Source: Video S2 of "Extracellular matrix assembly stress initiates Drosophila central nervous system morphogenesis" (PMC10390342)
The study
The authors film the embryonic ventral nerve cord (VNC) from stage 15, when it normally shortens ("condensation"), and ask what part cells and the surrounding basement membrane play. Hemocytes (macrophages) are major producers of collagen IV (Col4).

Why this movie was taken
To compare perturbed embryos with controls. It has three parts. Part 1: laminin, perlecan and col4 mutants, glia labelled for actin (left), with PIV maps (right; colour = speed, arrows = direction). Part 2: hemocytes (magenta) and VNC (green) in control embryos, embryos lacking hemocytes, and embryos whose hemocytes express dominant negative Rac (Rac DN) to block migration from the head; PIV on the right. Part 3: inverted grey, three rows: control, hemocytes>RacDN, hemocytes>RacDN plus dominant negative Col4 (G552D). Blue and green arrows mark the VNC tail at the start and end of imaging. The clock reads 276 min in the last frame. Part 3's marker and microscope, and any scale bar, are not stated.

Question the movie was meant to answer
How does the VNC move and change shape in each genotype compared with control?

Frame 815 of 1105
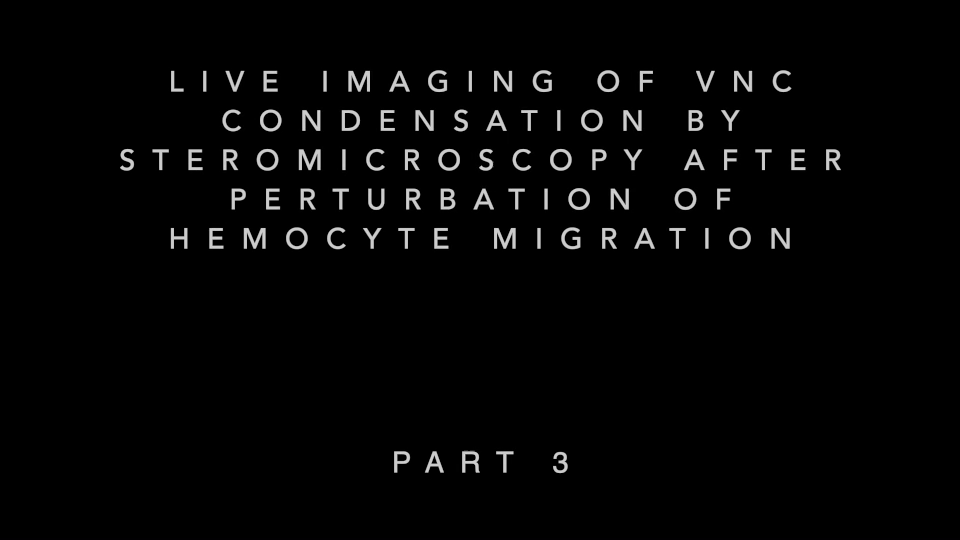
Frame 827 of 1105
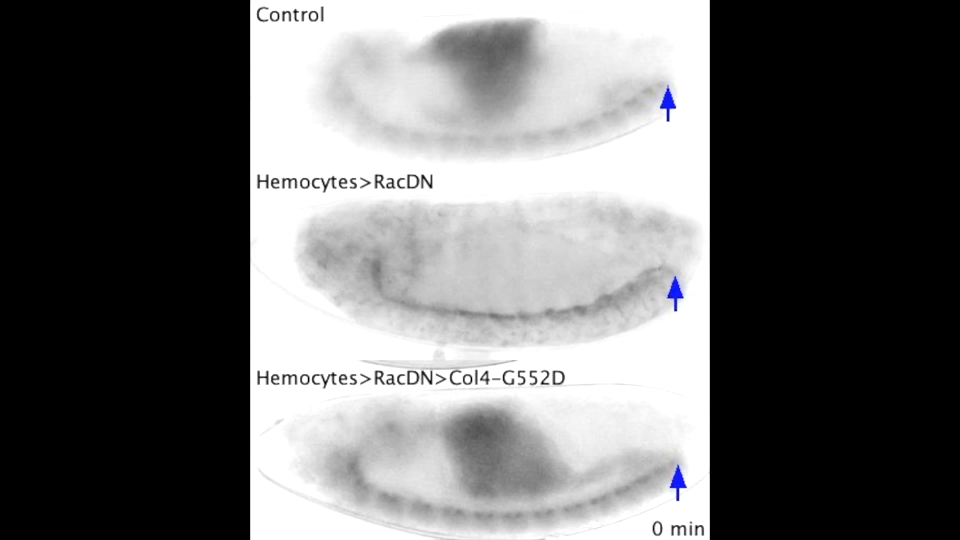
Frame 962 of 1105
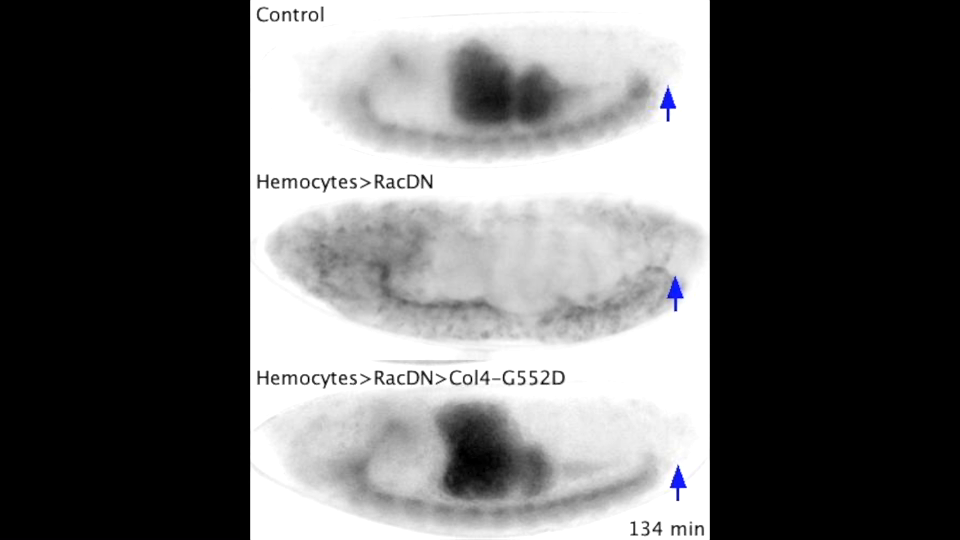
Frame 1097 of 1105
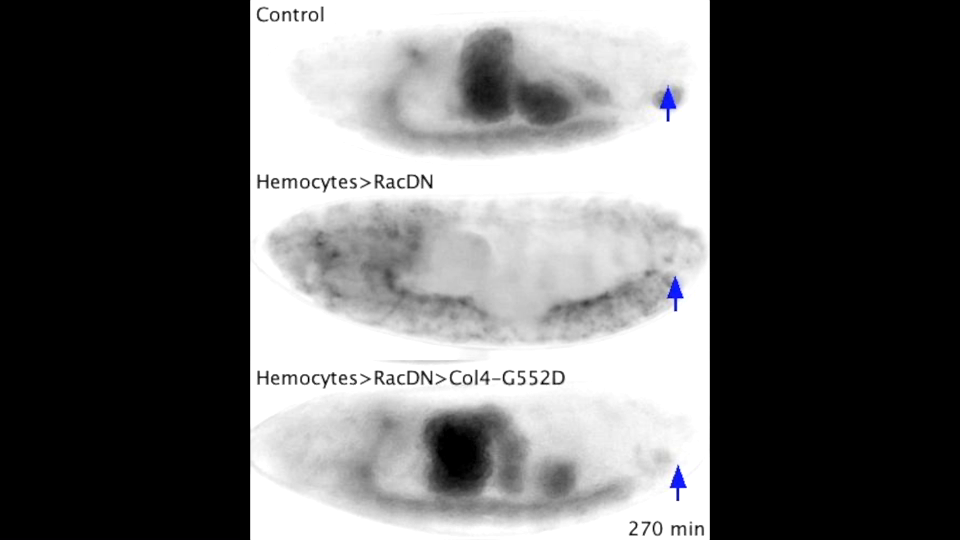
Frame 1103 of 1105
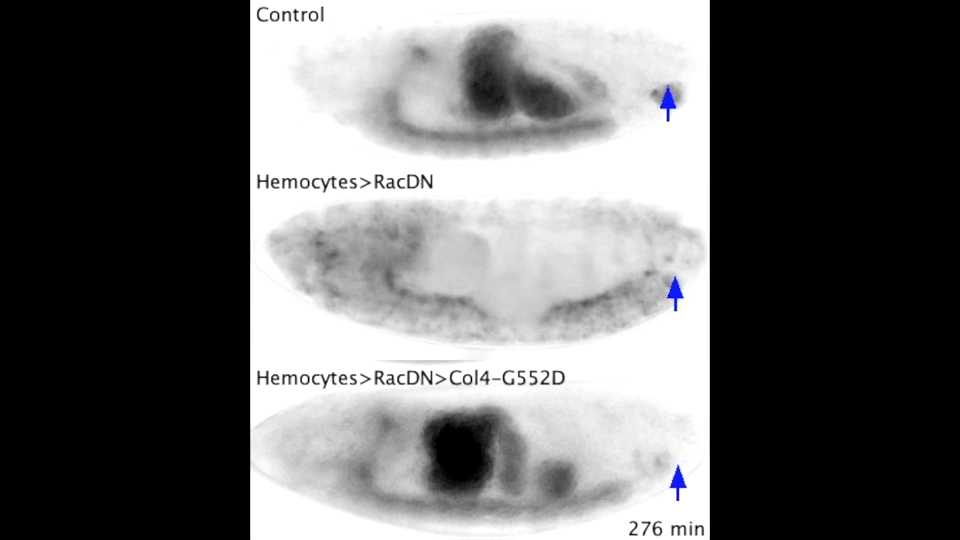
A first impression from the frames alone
The Rac DN cord may still contract but tear or thin in the middle because its tail is never released. Seen: the tail stays at its starting mark for the whole recording, the cord ahead of the dip shifts headward, the dip widens to a V, and a dense dorsal line strengthens along both banks. Inference: each half may be contracting toward its own held end, so force is present but the fixed tail turns shortening into mid-cord stretch. This differs from simple lack of condensation. Alternatives are gut pressure, elongation of the whole embryo, or cord leaving the focal plane at the dip.

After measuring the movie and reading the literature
Cord shortens in front while its middle stretches
In one fly embryo whose macrophages are stuck in the head, the nerve cord's tail hardly moves, yet its front part shortens by about a quarter while a short middle stretch lengthens and thins; a second such embryo also shortens in front but shows no stretched middle.

Limits first: no force, depth or collagen measurement can be made here, and the stretched middle is seen in one of two Rac DN embryos.

The nerve cord normally shortens by drawing in its tail. When macrophages are held in the head by Rac DN, the authors report that the tail barely moves, the gut herniates, and the cord appears to sever in the middle; Fig. S3D marks both banks. The dip is therefore theirs. The first reader proposed that both halves still contract and that the held tail turns this into a tear.

I tracked patches along the Part 3 cord. A synthetic test recovered imposed regional strain. By equal thirds at 272 min the front is 0.74 of its starting length, the middle 1.33 and the rear 0.99; narrower regions, chosen after seeing the tracks, give 0.76, 1.71 and 0.99. Drift or embryo elongation cannot give opposite strains in neighbouring regions. Front loss roughly equals middle gain, which is how the tail can look still while tissue shortens.

This supports local shortening but not the reader's mechanism. The rear keeps its length and its bank moves headward, toward the gap. The tail curl creeps about 10 px. The dorsal line darkens on both banks, including the one that does not shorten, so it is not a mark of contraction.

The second Rac DN embryo, in Part 2, also shortens in front (0.87), but its middle shortens too (0.88), and its front end moves tailward rather than its dip side moving far headward. Its unshortened rear is not special: control and hemocyte-free rears are also about 1.0 by 160 min. It shows a crease beside a gut lobe, without an open gap.

Nor is front shortening special to Rac DN. In Part 3 it is 0.78 in control and 0.73 with Col4-G552D added, although another window gave 0.95 for the latter. So the measurements do not show that excess head collagen makes the front contract. What separates the Part 3 Rac DN cord from its neighbours is the lengthened middle and unshortened rear, and the control rear is poorly tracked.

Gut pressure is a serious rival: a rounded lobe fills the dip, and widening starts no later than front shortening. A pale ventral strip survives, so complete severing is not shown; loss of focus remains possible.

What seems left as new beside the source paper and PMC5714436 is modest: regional lengths reveal shortening that tail tracking misses. Its cause is untested.

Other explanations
A. First reader's version (both halves contract toward their own held ends): about 0.05. Nearly static tail fits; the rear keeps its length and its bank moves toward the gap.
B. Gut herniation alone deforms the cord: about 0.4. For: authors note the herniation and that it appears to deform the VNC; rounded lobe in the dip; early widening. Against: a simple wedge should drive the rear bank tailward, but it moves headward; all three front sub-segments shorten, about 0.72, 0.82, 0.80.
C. Complete severing: about 0.15. For: authors' 'apparent severing'; dorsal line lost. Against: a ventral strip persists to the end, though it may be epidermis.
D. Cord out of focus or displaced sideways at the dip: about 0.25 as a contributor. For: widefield cannot show depth; the Part 2 front cord twists; gap texture falls 6.6 to 3.1. Against: texture in both banks stays high.
E. Whole-embryo drift or elongation: below 0.05.
F. Tracker artefact: below 0.05 for Part 3 RacDN; appreciable for the control rear and G552D rows.
Rivals B-D can coexist with the best reading; figures do not sum to 1.

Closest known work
PMC10390342 (source; passages read, figures viewed) is nearest. Same: dip/apparent severing, nearly fixed tail, gut herniation, uneven-Col4 account. Left as new: only that regional lengths show a shortened front and stretched middle behind a near-zero tail score.
PMC5714436 (passages read): blocked hemocytes concentrate Col4 around themselves in the head; Pvf2 gives dense matrix on the head VNC and sparse in the tail; condensation fails; uneven Col4 may be worse than none. Differs: the passages read score end-point condensation, not regional strain.
Olofsson & Page 2005: seen only as a citation, not opened; its title reports that blocking hemocyte migration inhibits condensation.
PMC9905486 (keyword passages only): no hemocyte-linked severing found.
PMC11373656: search result only.

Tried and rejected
- Excess collagen tension in the front as main cause: lowered to 0.2 after equal-thirds tests showed similar front shortening in control and G552D rows.
- 'Rear fails to shorten' as a repeated RacDN effect: withdrawn for Part 2, where control (1.00) and hemocyte-free (1.04) rears do not shorten either by 160 min. It holds only against the Part 3 control, whose rear value rests on few points.
- 'G552D row cannot be measured': too strong. It gives values, but they depend on the window (0.95 v 0.73 in front).
- Dense optical flow run but not used. Trackers beside the blue arrow and gut glare discarded.
- Part 3 frames read show no exact repeats; Part 2 holds each time point for about 10 file frames, so 17 time points were used.
- Literature searches gave nothing closer.

